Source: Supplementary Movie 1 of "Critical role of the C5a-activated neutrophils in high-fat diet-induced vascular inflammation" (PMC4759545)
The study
The authors feed wild-type C57BL/6 mice a high-fat diet (1.25% cholesterol, 20% fat) or normal chow from 7 weeks of age, and use intravital microscopy of the femoral artery to study how leukocytes behave at the vessel surface.

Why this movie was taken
It belongs to a diet time course (1, 2, 4 or 8 weeks, each with a normal-chow control). This mouse had 1 week of high-fat diet; the matching control is a separate movie. The anaesthetised, ventilated mouse received Rhodamine 6G, a fluorescent dye that labels circulating leukocytes, through the right femoral vein. The left femoral artery was then viewed at the level of the epigastric branch with a 20x water-immersion objective. Single greyscale panel; brighter means more dye fluorescence. The methods state 1 min at 5 frames per second, but this file has 61 frames, so the true frame interval is uncertain. No clock or scale bar in the frames.

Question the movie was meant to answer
How do labelled leukocytes behave relative to the artery's surface after 1 week of this diet?

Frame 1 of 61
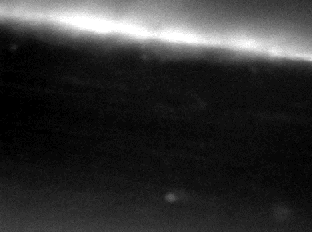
The femoral artery carries fast, pulsatile blood past a single layer of endothelial cells, and leukocytes labelled by Rhodamine 6G travel in that stream. A healthy arterial endothelium displays few adhesion molecules and high shear sweeps cells along, so leukocytes rarely stop there. In other inflamed vessels, endothelial P- and E-selectin let leukocytes tether and roll, and VCAM-1 and ICAM-1, binding activated leukocyte integrins, then hold them firmly. The experiment asks whether one week of cholesterol-rich diet, probably before any plaque forms, has begun to make this endothelium adhesive.

The artery probably occupies the broad dark band, bordered on one side by strongly dye-loaded tissue; Rhodamine 6G accumulates in mitochondria of many cells, so that glow need not mean leukocytes. At this moment few leukocytes are evident near the arterial surface: one compact, round cell-sized body lies toward the opposite border, with a fainter, blurred one nearby that is probably out of focus, and a few dim spots sit beside the bright margin. Very faint streaks along the vessel axis may be cells smeared by rapid flow, or wall texture. A single frame cannot separate adherent, rolling and passing cells, or place them inside rather than outside the wall; whether each spot holds its position over the coming frames will help decide.

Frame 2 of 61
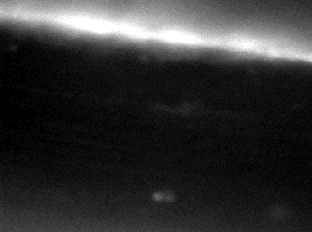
Blood is carrying one leukocyte slowly along the vessel near the border opposite the bright tissue. The cell has advanced about one cell diameter along the axis, while the bright margin and the dim spots beside it have stayed still, so tissue motion does not explain its travel. It also remains a discrete body, whereas a cell in the fast central stream would blur into a streak or cross the field, so it is probably close to the wall, where flow is slowest. Slow near-wall passage and brief rolling on selectin bonds would look alike over one step, and nothing here shows a bond.

A dimmer companion lies just behind it, almost exactly where the cell was before. It is more likely the same cell, recorded before and after a quick step within one exposure, than a second leukocyte; arterial flow surges with each heartbeat, which could drive such a step. The fainter, blurred body farther along shifts only slightly. A diffuse streak strengthens in mid-vessel, possibly a leukocyte passing rapidly.

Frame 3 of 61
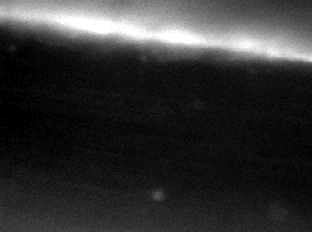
The leukocyte near the opposite border has paused: it stays within a fraction of its own diameter of its last position, so its earlier step did not continue as steady movement. The dim companion has vanished, which supports its having been the same cell caught before and after a step rather than a second leukocyte. A tethered cell can move in a stop-start way as bonds break and re-form, but slow flow at the wall between pulses could also leave an unbound cell almost still for a moment. Its slow pace still argues against free transport in the fast central stream.

The fainter body farther along and the dim spots beside the bright margin hold their places, as attached leukocytes or labelled wall cells would. The mid-vessel streak has gone, consistent with a cell carried through by flow. The weak spot left nearby was already there at the start, so it is a separate body that the streak passed beside.

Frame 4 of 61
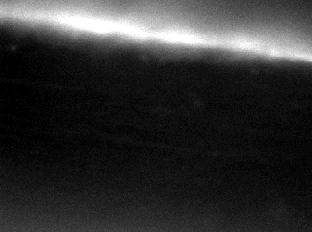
The leukocyte near the opposite border is gone: it was nearly still a frame ago, and now no body remains there or downstream of it. A pulse may have carried it off, or it may have moved away from the wall and out of focus. Either way its pause was short, which argues against the firm, integrin-based arrest that would have held it. Release from a few selectin tethers would look the same, but no bond or release is seen directly. The fainter body farther along has also dimmed, which leaves a local focus change possible, although the bright margin and the spots beside it are unchanged.

The weak mid-vessel spot has stayed close to its earlier place, so it is more likely a slow or attached cell, or a labelled wall cell, than a remnant of the earlier streak. Faint, thin streaks lie along the vessel axis, consistent with leukocytes passing too fast to be resolved.

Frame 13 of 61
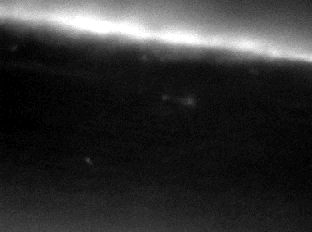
Leukocytes near this wall are moving in pulses and not settling. In mid-vessel, a bright leukocyte reached the weak spot one frame ago and begins this frame in almost the same place; a faint bridge joins it to a smaller image about four cell diameters along the axis. This is probably one cell recorded at both ends of a quick step made during the exposure, much like the doubled image of the first leukocyte, and in the same direction. A surge of flow with the heartbeat would explain a dwell, a jump and another dwell; brief bonds between jumps could add to it but are not shown. Two neighbouring cells remain possible.

Near the opposite border, another compact leukocyte has kept its place since the frame before, so it too is at least slow for the moment. Earlier in the interval one more compact cell held still in mid-vessel for about two frames and left, while thin streaks showed faster cells passing. The dim spots beside the bright margin have stayed in place, as firmly attached leukocytes or labelled wall cells would. Whether this traffic reflects the diet needs the normal-chow control.

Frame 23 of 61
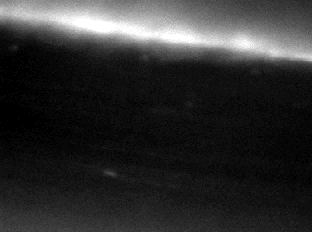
Leukocytes have been carried along the artery past the mid-vessel spot, and none has stayed. The bright leukocyte at frame 13 stepped on by about four cell diameters per frame, always in the same direction, with its doubled image showing dwell and jump, and was lost after frame 15. A second followed almost the same lane in frames 16-18. Such lockstep advances fit cells swept by the arterial pulse close to the wall, in contact only briefly if at all. A third leukocyte appeared at the spot one frame ago and has already left.

Several visits to one lane could hint at slightly stickier endothelium, but a streamline that brings cells near the focused wall is equally plausible. The weak spot itself remains, having shifted about one cell diameter along the axis since the start while the margin spots stayed still.

Near the opposite border a different cell, absent one frame ago, is drawn out along the axis with a faint trail, as a moving cell would be. The dim spots beside the bright margin persist as fixed leukocytes or labelled wall cells.

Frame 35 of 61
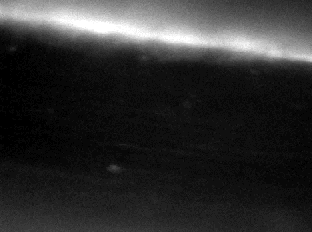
Leukocytes keep crossing this stretch of artery in long steps, and it holds no more stable cells than before. Between mid-vessel and the opposite border, one bright leukocyte advanced over frames 25-27, first by about two cell diameters and then by about four, and was gone. Others were seen for only a frame or two. Nearer mid-vessel, a compact body moved about six cell diameters between frames 33 and 34, then perhaps only one more as it dimmed, leaving the weak spot now seen downstream. All resolved steps go the same way along the axis, presumably with the blood. Uneven steps could come from bonds forming and breaking, but the pulse alone would also produce them, so rolling is not established.

The compact leukocyte now near the opposite border lies close to where one lay at frame 23, but it is a newcomer: that site was empty one frame ago. Thin axial streaks show other cells passing unresolved. The mid-vessel spot has barely moved over this interval and the spots beside the bright margin persist, so firm attachment remains possible for them but has not visibly increased.

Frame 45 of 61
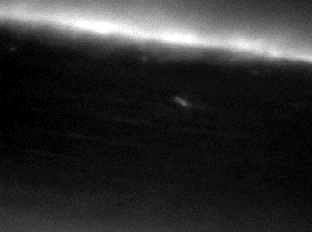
Leukocytes keep passing this arterial surface, with no gain in lasting adhesion. The leukocyte that appeared near the opposite border at frame 35 could be followed for four frames: it moved along the axis by a few cell diameters per frame, slowed to less than one, and was gone after frame 38. Another there made one step of about four cell diameters in frames 42-43, became drawn out and disappeared. Slowing could mean brief contact with the endothelium, but neither cell arrested, and slow near-wall flow between pulses could do the same.

A leukocyte has just appeared at the mid-vessel spot, which was bare of visitors one frame earlier. Its elongated body and faint axial trail suggest that it moved during the exposure. It is at least the third visitor seen at or beside this spot. An attached leukocyte there could capture others through L-selectin and PSGL-1, as in other inflamed vessels, though a lane of flow near the focused wall is as likely.

The dim mid-vessel body left by the frame 33-34 traveller has gone, so it did not become firmly attached. The spots beside the bright margin persist unchanged.

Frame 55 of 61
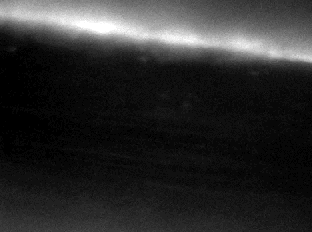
The leukocyte at the mid-vessel spot did not arrest: over frames 45-47 it stepped along the axis away from the spot and was lost, in the same lane earlier cells had taken. Farther toward the opposite border, two images about four cell diameters apart advanced together in frames 49-51 and reached the edge of view. They are either two leukocytes in file or, more likely, one cell caught at both ends of each pulse-driven step, since each new starting point lies close to the last end point. No bright leukocyte has appeared over the last four frames, while thin axial streaks show cells still passing.

One body behaves differently. A very dim body emerged beside the spot by frames 46-48, just after the bright leukocyte passed, and has since crept about one cell diameter along the axis, while the spot and the margin cells stayed nearly still. It is far slower than the passing cells, so it is probably in contact with the wall. It could be a slowly rolling leukocyte, but its dimness also fits a platelet, which Rhodamine 6G can label, or a wall feature changing focus. Any gain in lasting contact is at most this one uncertain body.

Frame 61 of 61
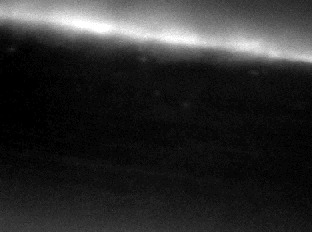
The artery ends this sequence with leukocytes still passing and none newly arrested. Between mid-vessel and the opposite border, a compact leukocyte appeared, kept its place for two frames, and was gone by this one. A brief tether broken by shear is possible, but so is a slow moment close to the wall between pulses. The faint axial streak now nearby could be that cell leaving or another passing.

The very dim body near the mid-vessel spot has continued to creep, about one more cell diameter along the axis since frame 55, in the direction taken by the passing cells. If it is one cell, slow rolling or drag along the endothelium fits better than firm arrest; active crawling would usually need minutes for such a distance. Its faintness limits confidence.

The mid-vessel spot and those beside the bright margin persist. Overall, leukocytes move past this surface with at most momentary contact and no accumulation of firmly attached cells; whether the diet altered this at all requires the normal-chow control.

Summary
The femoral artery carries leukocytes under high, pulsatile shear, and the endothelium can hold them only through adhesion molecules: selectins for tethers and rolling, VCAM-1 and ICAM-1 with leukocyte integrins for arrest. None was imaged. Most leukocytes here passed as faint streaks. A minority appeared as compact bodies, and all that could be followed moved the same way along the axis, often about four cell diameters per frame, and were lost within about four frames. Examples are frames 12-15 and 16-18 in one mid-vessel lane, 25-27, 35-38, 45-47 and 49-51. A few paused for about two frames (2-3, 10-11, 12-13, 59-60) and then vanished. The doubled images joined by a bridge, as at frames 13, 14 and 46, are probably single cells caught before and after a jump.

Spots beside the bright margin stayed throughout. The mid-vessel spot shifted about one cell diameter over the first 20 or so frames, then stayed nearly still. A second dim body, present by frames 46-48, crept about two cell diameters by the end. Attached leukocytes did not accumulate.

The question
Largely answered for this mouse. After one week of high-fat diet, labelled leukocytes moved past the arterial surface with at most momentary contact, no convincing rolling and no new arrest. The authors' caption likewise says the leukocytes did not interact with the vessel surface. In the normal-chow control movie, occasional leukocytes also cross in long steps and are lost within a few frames, so no diet effect is evident. In the 4-week diet movie, by contrast, many cells can be followed for six to over twenty frames at about five to six times shorter steps, and some stay put: that is rolling and adhesion, and it is absent here. This group has counted a cell as adherent when it stays still for at least 3 s (PMC3591208). The margin spots may be attached cells or labelled wall cells, depth is unresolved, and one mouse per group in view cannot give a rate.

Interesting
First, near-wall leukocytes seem to advance in beats. In frames 12-18 each exposure shows about one dwell and jump, and the next begins near where the last ended. At 5 frames per second this would be roughly one step per heartbeat, plausible for pentobarbital-anaesthetised mice at about 376 beats per minute (PMC10390160), the anaesthetic used in an earlier femoral artery study by the group (PMC3591208). That would make this file about 12 s, not a minute. Confidence is moderate; recording the ECG with faster imaging would test it.

Second, the late dim body creeps about one pixel-scale step per frame, far slower than passing cells but, on either timing, too fast for ordinary integrin-dependent crawling. A slowly rolling leukocyte or a platelet is likelier. Confidence is low. Separate labels for neutrophils, monocytes and platelets, and P-selectin blockade, would distinguish them.

Third, several leukocytes appeared at or near the mid-vessel spot (frames 12, 16, 22 and 45), and most then followed the same lane. The endothelium or an attached cell there might slow them, or a streamline may bring them into the focused near-wall layer. Confidence is low. Tracer beads would show whether non-adhesive particles use the same lane; PSGL-1 blockade and VCAM-1 or P-selectin staining would test stickiness.

